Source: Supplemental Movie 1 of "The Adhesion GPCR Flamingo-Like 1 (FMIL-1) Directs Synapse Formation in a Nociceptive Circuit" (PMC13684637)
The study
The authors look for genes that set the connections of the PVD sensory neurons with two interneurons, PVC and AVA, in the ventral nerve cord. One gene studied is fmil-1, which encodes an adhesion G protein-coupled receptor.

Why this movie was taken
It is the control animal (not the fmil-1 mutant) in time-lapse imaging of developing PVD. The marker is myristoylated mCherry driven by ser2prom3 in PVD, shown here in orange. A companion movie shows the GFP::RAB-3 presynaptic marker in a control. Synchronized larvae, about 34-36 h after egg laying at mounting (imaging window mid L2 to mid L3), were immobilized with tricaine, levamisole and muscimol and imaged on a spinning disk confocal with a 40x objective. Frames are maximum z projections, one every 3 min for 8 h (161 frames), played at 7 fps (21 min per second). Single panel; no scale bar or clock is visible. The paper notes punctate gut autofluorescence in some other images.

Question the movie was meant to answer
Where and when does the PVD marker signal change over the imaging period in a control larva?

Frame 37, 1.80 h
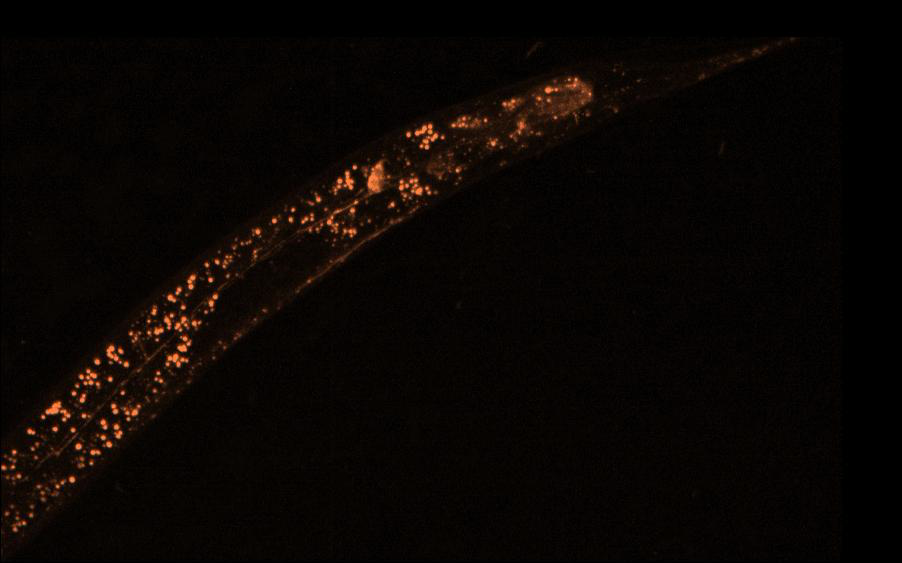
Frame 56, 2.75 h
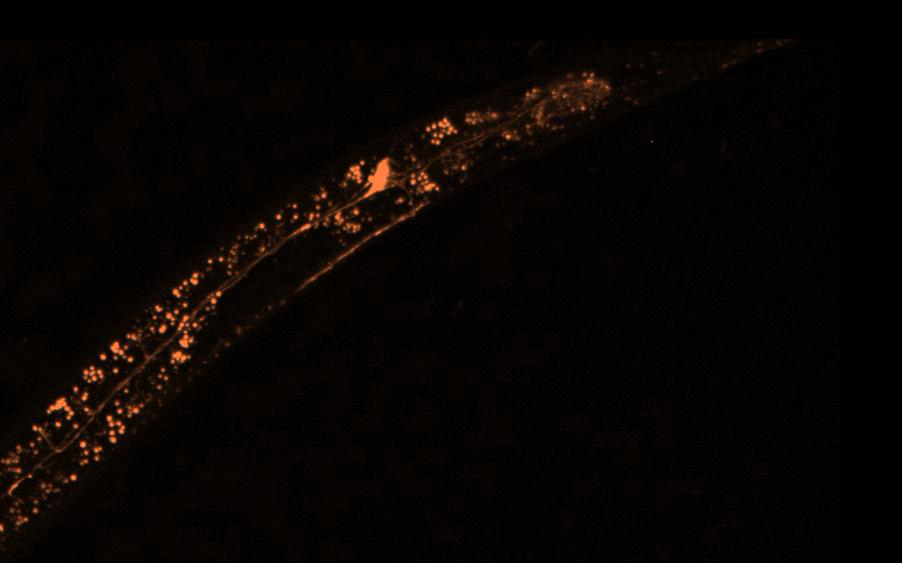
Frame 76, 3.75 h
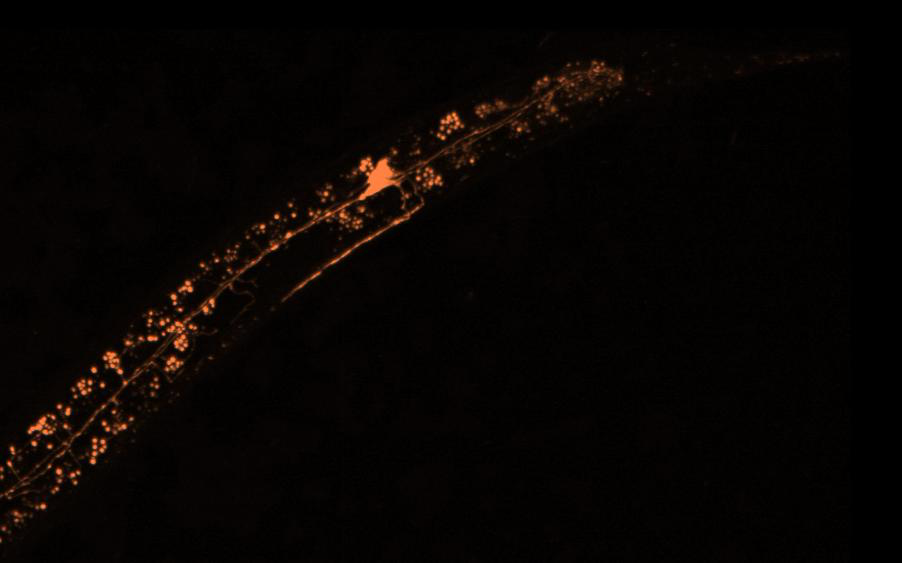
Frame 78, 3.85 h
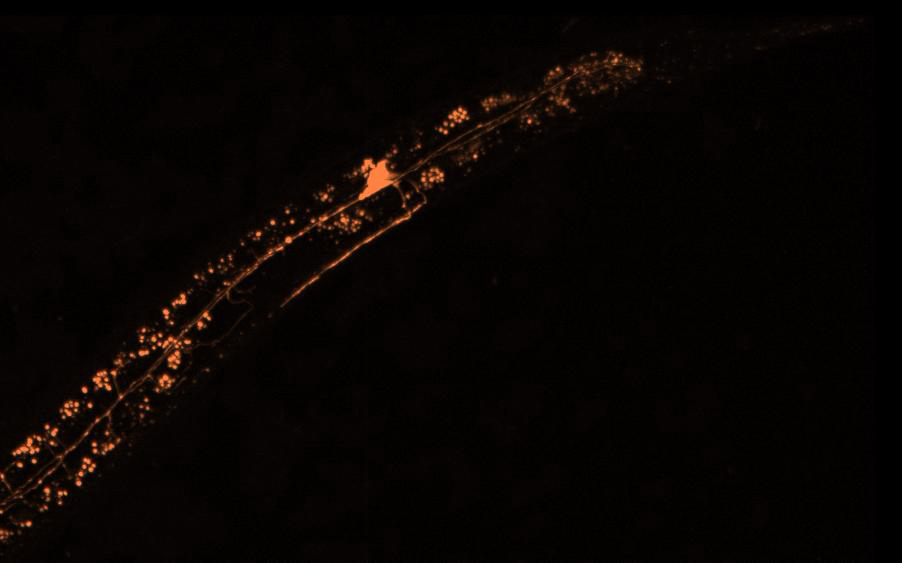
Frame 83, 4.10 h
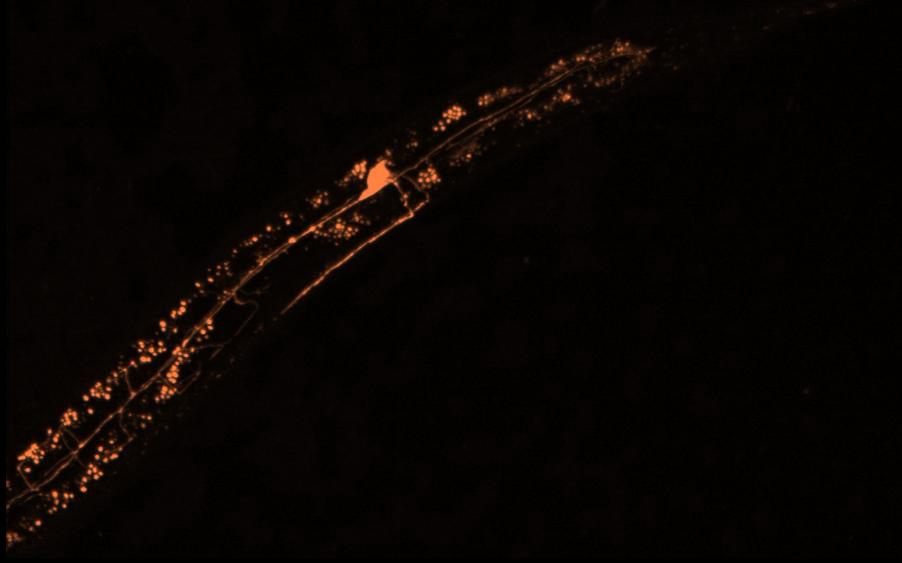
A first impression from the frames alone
Cord axon brightens but hardly lengthens while the dendrites of the same cell type keep branching. Frames: once the cord segment can be traced, its front end keeps its place relative to nearby tissue to 8 h, apart from body shortening and lengthening. Over the same period secondary dendrites grow, turn and separate. Inference: axon and dendrite growth may be uncoupled in this window, because the axon has reached its target zone, is pausing during synapse assembly, or is selectively slowed. A general arrest from anaesthesia or lack of food fits poorly because dendrites still grow. The front tip could still be dim and extend unseen.

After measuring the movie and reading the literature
Nerve fibre near its stop before branches grow
In one young control worm the axon of a pain-sensing neuron is already close to its stopping place near the future vulva when it can first be traced, and over the next six hours it mostly brightens and stretches with the body while dendrites of the same cell type keep growing, which fits the order of growth already known.

Three tests could not be completed. There is no second control animal, the fmil-1 animal could not be normalized to its body because no branch survived tracking through a bend, and an artificial advancing tip was missed before about frame 44. Tip movement in the first two hours is therefore untested, as is any cause of stopping.

In the one control animal (1 of 1) the axon hardly lengthens. From frame 47 to 71 its front edge stays within 153-157 pixels along the cord while spots within it and dots ahead of it hold their places. From frame 60 to 161, length divided by a soma-to-dendrite distance shows no upward trend in 102 of 102 tracked frames (slope -0.005 per hour). Nothing brightens ahead of the tip. Meanwhile the posterior primary dendrite advances nearly 60 pixels past the gut end, and ventral branches form, so general arrest is unlikely.

Some measurements go the other way. The edge drifts forward by about 8 pixels, 5%, before frame 47, just as contrast doubles. Relative to one dendrite base the tip shifts forward about 15 pixels, 8-9%, across the posture change at frames 80-90, then stays flat. It also gains on a gut-granule cluster, though gut contents slide. A short final advance is therefore possible. The fmil-1 animal (1 of 1) shows no net raw lengthening, 166 pixels early and 164 at the end.

The tip lies under the middle of the gonad, where the vulva is expected; that identity is inferred. The source paper says the axon reaches its anterior limit at the vulva in L3, about 38 h after laying, and afterwards lengthens as the animal grows. Another paper reports that the PVD axon always grows out first, before the primary dendrites and branches. The most likely reading is that the marker reveals an axon that is near the end of its outgrowth. The apparent uncoupling is then a known sequence. A pause for synapse assembly, or selective slowing by mounting, is not excluded, and unmounted siblings with an earlier marker would be needed.

What remains new is a detailed tip record in a single animal. The paper words FMIL-1 as acting 'during PVD axon outgrowth'. In these two animals, RAB-3 accumulates with little visible tip advance, which at most qualifies that wording. Observation confirmed as 'hardly', explanation known, interest low.

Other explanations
1. Slow real final advance, up to about 10-15% in total, then stop (0.12): fits the drift before frame 47 and the shift at 80-90; the first coincides with doubling contrast, the second with a posture change; slope after is flat. 2. Pause for synapse assembly (0.04): RAB-3 puncta appear in the window; no resumption seen; not tested. 3. Selective slowing by anaesthetic or lack of food (0.05): no unmounted siblings in the movies; dendrite growth argues only against general arrest. 4. Dim leading filament (0.03): no signal rise ahead; a filament far below threshold is not excluded. 5. Pure artefact of drift or display scaling (0.01): the edge is tied to tissue marks. 'Uncoupling' as a regulated mechanism is not shown.

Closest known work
Nearest is the source, PMC13684637 (opened): same neuron and movies, states the stop at the vulva in L3 and later lengthening with body size. PMC7375809 (opened): PVD axon always grows out first, then anterior and posterior dendrites, then branches. Left as new: only a landmark-normalized record of the tip in one control, which adds detail and no new biology. PMC6605669 (opened): PVD dendrite dynamics; no axon timing in passages read. PMC9714909 (opened): dendrite microtubules; no axon tip data in passages read. PMC2916846 (abstract only): HSN axon timing, another neuron.

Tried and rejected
Gut-texture stretch registration failed across frames 74-100 (correlation 0.14-0.30). First kymograph origin shifted between epochs, so lengths were re-measured from the cord-entry corner. The 50% threshold tip was unstable (91-152 px over tapering, overlapping axons). Autofluorescent dots ahead of the tip are good marks to frame 80 (first dot about 12-14 px ahead), but could not be matched securely at frames 90-104. By eye the tip also gains on a gut-granule cluster near the soma (about 95 to 124 px, frames 60 to 161, read); that is against a fixed tip, but gut granules slide, so it was given little weight. fmil-1 normalization failed. Consecutive identical frames: none.

